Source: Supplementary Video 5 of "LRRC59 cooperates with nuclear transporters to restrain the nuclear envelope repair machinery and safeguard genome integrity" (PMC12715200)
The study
The authors look for proteins that act with the ESCRT-III membrane repair machinery when the nuclear envelope breaks in cultured human cells. They deplete candidate proteins with siRNA and follow rupture and repair by live spinning-disk confocal imaging.

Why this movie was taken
It compares an ESCRT-III subunit at nuclear envelope ruptures under three treatments. The cells are human RPE1 (retinal pigment epithelial) cells expressing CHMP4B-LAP-mNeonGreen (green, the ESCRT-III subunit) and mCherry-NLS (red, a nuclear import reporter whose leakage out of the nucleus is used to identify a rupture). Three panels, left to right: siCon (non-targeting control), siLRRC59 1 (LRRC59 depleted, siRNA #1), siCHMP2A (the ESCRT-III subunit CHMP2A depleted). Related experiments also deplete Lamin B1; the caption does not say whether this was done here. The printed clock runs from -20 to 30 min, about 2 min per frame, with rupture set at 0 min. Scale bar 10 µm.

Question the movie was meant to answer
How do CHMP4B and the nuclear reporter behave before and after a nuclear envelope rupture, and does this differ between the three treatments?

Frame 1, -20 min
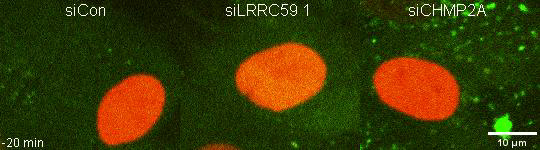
The nuclear envelope is intact in all three cells: each nucleus holds mCherry-NLS behind a sharp boundary, with little in the cytoplasm. Import through nuclear pores keeps concentrating the reporter, and the sealed double membrane prevents it from leaking back. A rupture would let it spill out, while resealing would let import refill the nucleus.

CHMP4B is the main filament-forming ESCRT-III subunit. In other work, CHMP7 and the inner nuclear membrane protein LEMD2 recruit it to envelope holes, where its polymers help to constrict and seal the membrane. CHMP2A normally joins these polymers and helps VPS4 remodel and disassemble them. LRRC59, a membrane protein of the ER and nuclear envelope, is the candidate being tested: does its loss change CHMP4B arrival, its persistence or the reporter's recovery?

At this baseline no cell shows a CHMP4B focus at the nuclear rim. In the control and LRRC59-depleted cells CHMP4B is mostly diffuse, with a few faint cytoplasmic puncta. Around the CHMP2A-depleted nucleus, many bright puncta and one large aggregate are already present, probably polymers stalled on endosomes or other membranes. The small notch in the LRRC59-depleted nucleus may be an envelope irregularity, but nothing is leaking there.

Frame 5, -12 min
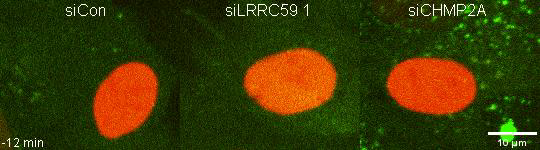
All three envelopes stay sealed over these eight minutes: mCherry-NLS remains concentrated behind a sharp nuclear edge, the cytoplasm does not brighten, and no CHMP4B focus forms at any rim. Without a hole, ESCRT-III has no visible reason to gather there, even in the cells lacking LRRC59 or CHMP2A.

The nuclei are still under mechanical load. Each shifts by about 2-3 µm, and the control and CHMP2A-depleted nuclei also turn by roughly 10°, probably as actomyosin and microtubule motors pull on them through the cytoskeleton. The notch in the LRRC59-depleted nucleus flickers in depth by a fraction of a micrometre but is as deep now as at -20 min. It never leaks, so it looks like a stable fold or dent rather than an open gap.

The CHMP4B puncta and large aggregate in the CHMP2A-depleted cell persist throughout. This fits slow polymer turnover when CHMP2A is missing, and shows that this accumulation precedes rupture and should not be mistaken for a response to it.

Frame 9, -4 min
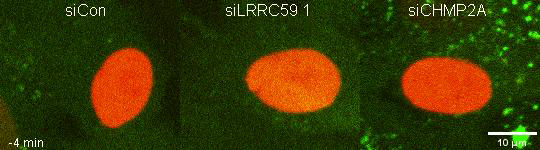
All three nuclear envelopes still hold four minutes before rupture. mCherry-NLS stays concentrated in each nucleus, the surrounding cytoplasm does not brighten, and no CHMP4B focus appears at a rim. There is therefore no visible early ESCRT-III gathering that marks where an envelope will fail, although a very small or brief gap could escape two-minute sampling.

The control nucleus moves a few micrometres and turns about 10° further while keeping its tapered outline. The LRRC59-depleted nucleus lengthens slightly and narrows toward its tapered end, whose very tip is now faintly pointed. This could be the lamina yielding locally under tension, but without leakage that remains a guess. The notch, a few micrometres from the tip, persists at about the same depth.

In the CHMP2A-depleted cell, the nucleus and the large CHMP4B aggregate shift a similar distance in the same direction, so the cell body is probably moving as a unit, though stage drift could contribute. The aggregate and puncta remain cytoplasmic and bright, as expected if their polymers turn over slowly.

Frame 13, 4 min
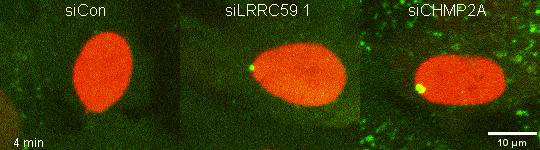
All three envelopes rupture between -2 and 0 min: mCherry-NLS spills into the cytoplasm, the nuclei dim and lose about 5-7% of their imaged area, probably as pressure escapes. CHMP4B already marks one rim site at 0 min, so ESCRT-III assembles within one two-minute interval even without LRRC59 or CHMP2A.

Two envelopes show where they will fail. At -2 min the control nucleus has pushed out a small reporter-filled bleb and the LRRC59-depleted one a tiny point at its narrow tip; CHMP4B appears at both places. This fits bulging through weakened lamina, where ruptures occur in other work (PMC8657813). The notch lies 3-4 µm from the break.

The courses then diverge. The control nucleus dims most, yet its cytoplasm clears about three quarters of the rise by 2 min as its CHMP4B focus almost disappears. The LRRC59-depleted cell clears less than half by 2 min and about four fifths by 4 min; its focus is brightest at 2 min and still compact at 4 min. The CHMP2A-depleted cell still holds about two fifths of the rise at 4 min while its focus grows, as if leakage or weaker import slows recovery. These are single cells, so differences are provisional.

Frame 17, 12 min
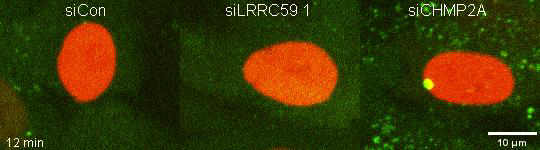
ESCRT-III now comes off the envelope in the LRRC59-depleted cell but stays in the CHMP2A-depleted one. The compact CHMP4B focus without LRRC59 is bright at 4 min, all but gone by 6 min and does not return. Its filaments can therefore still be dismantled, probably by VPS4 with CHMP2A's help, only a few minutes later than in the control.

Without CHMP2A, the CHMP4B focus gains roughly another fifth by 6 min, then holds nearly steady through 12 min, moving with the nucleus at the same end. Disassembly is clearly failing, while net accumulation slows; ongoing exchange of subunits cannot be excluded.

No second leak appears, but the cytoplasm clears unevenly. Almost all of the spilled mCherry-NLS has gone from the control and LRRC59-depleted cells by 12 min, whereas about a fifth remains in the CHMP2A-depleted cell. A small residual hole or weaker import could explain that tail; a lasting focus still does not mean a large open hole. All three shrunken nuclei remain slightly smaller than before rupture. The control and LRRC59-depleted nuclei become blunter at their tapered ends, perhaps as local tension relaxes.

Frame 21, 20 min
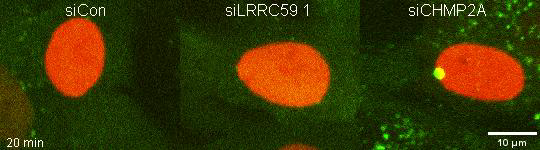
All three repaired envelopes keep mCherry-NLS concentrated in the nucleus through 20 min: the cytoplasm does not brighten again and no new CHMP4B focus forms. The LRRC59-depleted nucleus barely changes shape at the end that ruptured, and that end neither leaks nor recruits ESCRT-III again, so the repair is stable at least at two-minute sampling.

The CHMP2A-depleted cell not only keeps its CHMP4B focus 20 minutes after rupture, long after the other two cells cleared theirs, but enlarges it: its area and total signal are about a fifth to a quarter greater than at 12 min, although cytoplasmic puncta do not grow in parallel. As this nucleus drifts and tilts slightly, the focus turns with it, so the polymer is probably still anchored to the envelope at the old rupture site rather than being a cytoplasmic aggregate lying alongside. CHMP4B is therefore still being added faster than it leaves, as expected if VPS4 cannot efficiently remodel filaments lacking CHMP2A. The retained reporter suggests that CHMP4B removal is not needed to keep the nucleus largely compartmentalised.

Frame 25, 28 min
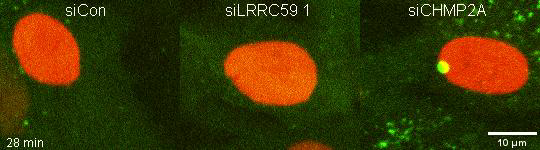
The repaired control envelope now withstands a clear mechanical challenge. Its nucleus travels about 6 µm, mostly after 22 min, while its long axis turns by nearly 50° and its trailing end becomes angular. mCherry-NLS nevertheless stays concentrated, with no cytoplasmic flash and no new CHMP4B repair focus; the small puncta it approaches were already in the cytoplasm. Cytoskeletal forces are probably pulling and turning this nucleus, since the other two move only 1-3 µm.

The LRRC59-depleted nucleus also stays sealed, and its previously ruptured end keeps nearly the same width. The slight indentation beside it is probably the notch present before rupture, so repair has neither erased nor worsened it.

Without CHMP2A, CHMP4B still marks the same end of the nucleus at 28 min and moves with it, slightly larger again than at 20 min and about 2.3 µm across. Cytoplasmic puncta also remain, consistent with a general defect in polymer turnover. All three nuclei have now regained their pre-rupture area, as expected once import refills a closed compartment. The clearest lasting difference among these three cells is therefore CHMP4B removal, not gross reporter retention.

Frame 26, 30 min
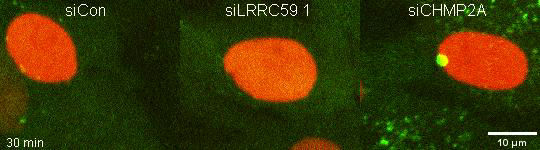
All three envelopes remain sealed to the reporter at the end of the recording. mCherry-NLS stays concentrated behind a sharp edge in each nucleus and the cytoplasm does not brighten again, so import and the membrane barrier are still holding the compartment 30 minutes after rupture. Each nucleus shifts by only about 1 µm, and a neighbouring nucleus beside the LRRC59-depleted one moves with it, so drift or shared cell movement may explain part of this.

CHMP4B puncta now overlap the control nuclear rim, but the brightest was already beside the nucleus at 28 min and hardly moves as the nucleus slides onto it. With no leakage, it is most likely a cytoplasmic punctum rather than new ESCRT-III recruitment. The notched end of the LRRC59-depleted nucleus stays dented without CHMP4B or leakage.

Without CHMP2A, the bright CHMP4B focus follows the moving nuclear end, at nearly its 28 min size. Diffuse CHMP4B-channel signal in this nucleus also remains well below its pre-rupture excess over the cytoplasm, unlike in the other two, perhaps because subunits are locked in polymers, although reporter bleed-through or incomplete reporter recovery could contribute. With one cell per treatment, the LRRC59 difference is only suggestive.

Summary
The nuclear envelope separates nucleus from cytoplasm, while import through pores keeps mCherry-NLS concentrated inside. From -20 to -2 min all three envelopes hold, with no CHMP4B focus at any rim. The CHMP2A-depleted cell already contains bright cytoplasmic CHMP4B puncta, probably stalled polymers on other membranes.

Each envelope ruptures between -2 and 0 min. The reporter spills out, each nucleus loses about 5-7% of its imaged area, and CHMP4B already marks one rim site at 0 min. The control cell clears most spilled reporter by 2 min as its focus almost disappears. The LRRC59-depleted cell clears most by 4 min; its focus peaks at 2 min and is nearly gone by 6 min. The CHMP2A-depleted cell reconcentrates the reporter too, but its cytoplasm clears with a tail beyond 12 min, and its focus more than doubles in signal, mostly early, and remains through 30 min.

No second leak is visible, and nuclear area is regained by 28 min. Gross compartmentalisation therefore returns without CHMP4B removal and despite CHMP2A depletion, although a small hole or weaker import could explain the slow tail.

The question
Before rupture (-20 to -2 min), mCherry-NLS is nuclear and CHMP4B is absent from the rim in all three cells. At 0 min the reporter leaks and CHMP4B gathers at one site under every treatment, so neither depletion prevents recruitment at this time resolution.

The treatments then differ. Control clears CHMP4B by about 2 min, LRRC59 depletion by 6 min, and CHMP2A depletion not by 30 min (12, 20 and 30 min frames). About a quarter of the cytoplasmic reporter rise remains at 2 min in control; at 4 min a fifth remains after LRRC59 depletion and two fifths after CHMP2A depletion. The nuclear signal is near the display ceiling, so full nuclear recovery cannot be timed.

The movie answers the question partly. The CHMP2A difference is clear in this cell; the LRRC59 difference spans only one or two sampling intervals, with one cell per treatment.

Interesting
1. Just before rupture, the control nucleus pushes out a small bleb and the LRRC59-depleted nucleus a tiny point, and CHMP4B then appears at exactly those places. Locally weak lamina could let the envelope bulge and break. The coincidence is well seen, the cause is a guess; the notch is 3-4 µm away and probably not the break site. Faster imaging with tagged lamins would test it.

2. The CHMP2A-depleted cell recruits CHMP4B to the rupture despite having many cytoplasmic puncta beforehand, yet its diffuse nuclear CHMP4B-channel signal does not recover as in the other cells. Enough free subunit probably remains for recruitment, while the growing focus may tie some up. Recruitment is clear; the pool explanation is a guess. FRAP of puncta and rim focus, with single-label cells to exclude bleed-through, would test it.

3. The lasting CHMP4B focus turns and travels with the CHMP2A-depleted nucleus and widens from about 1.2 to 2.3 µm, suggesting an anchored polymer that still gains subunits, perhaps at a sealed scar or a small unsealed hole. Anchoring and growth are well supported; membrane state is unknown. Correlative electron tomography, and reporter retention after blocking import, could separate these possibilities.

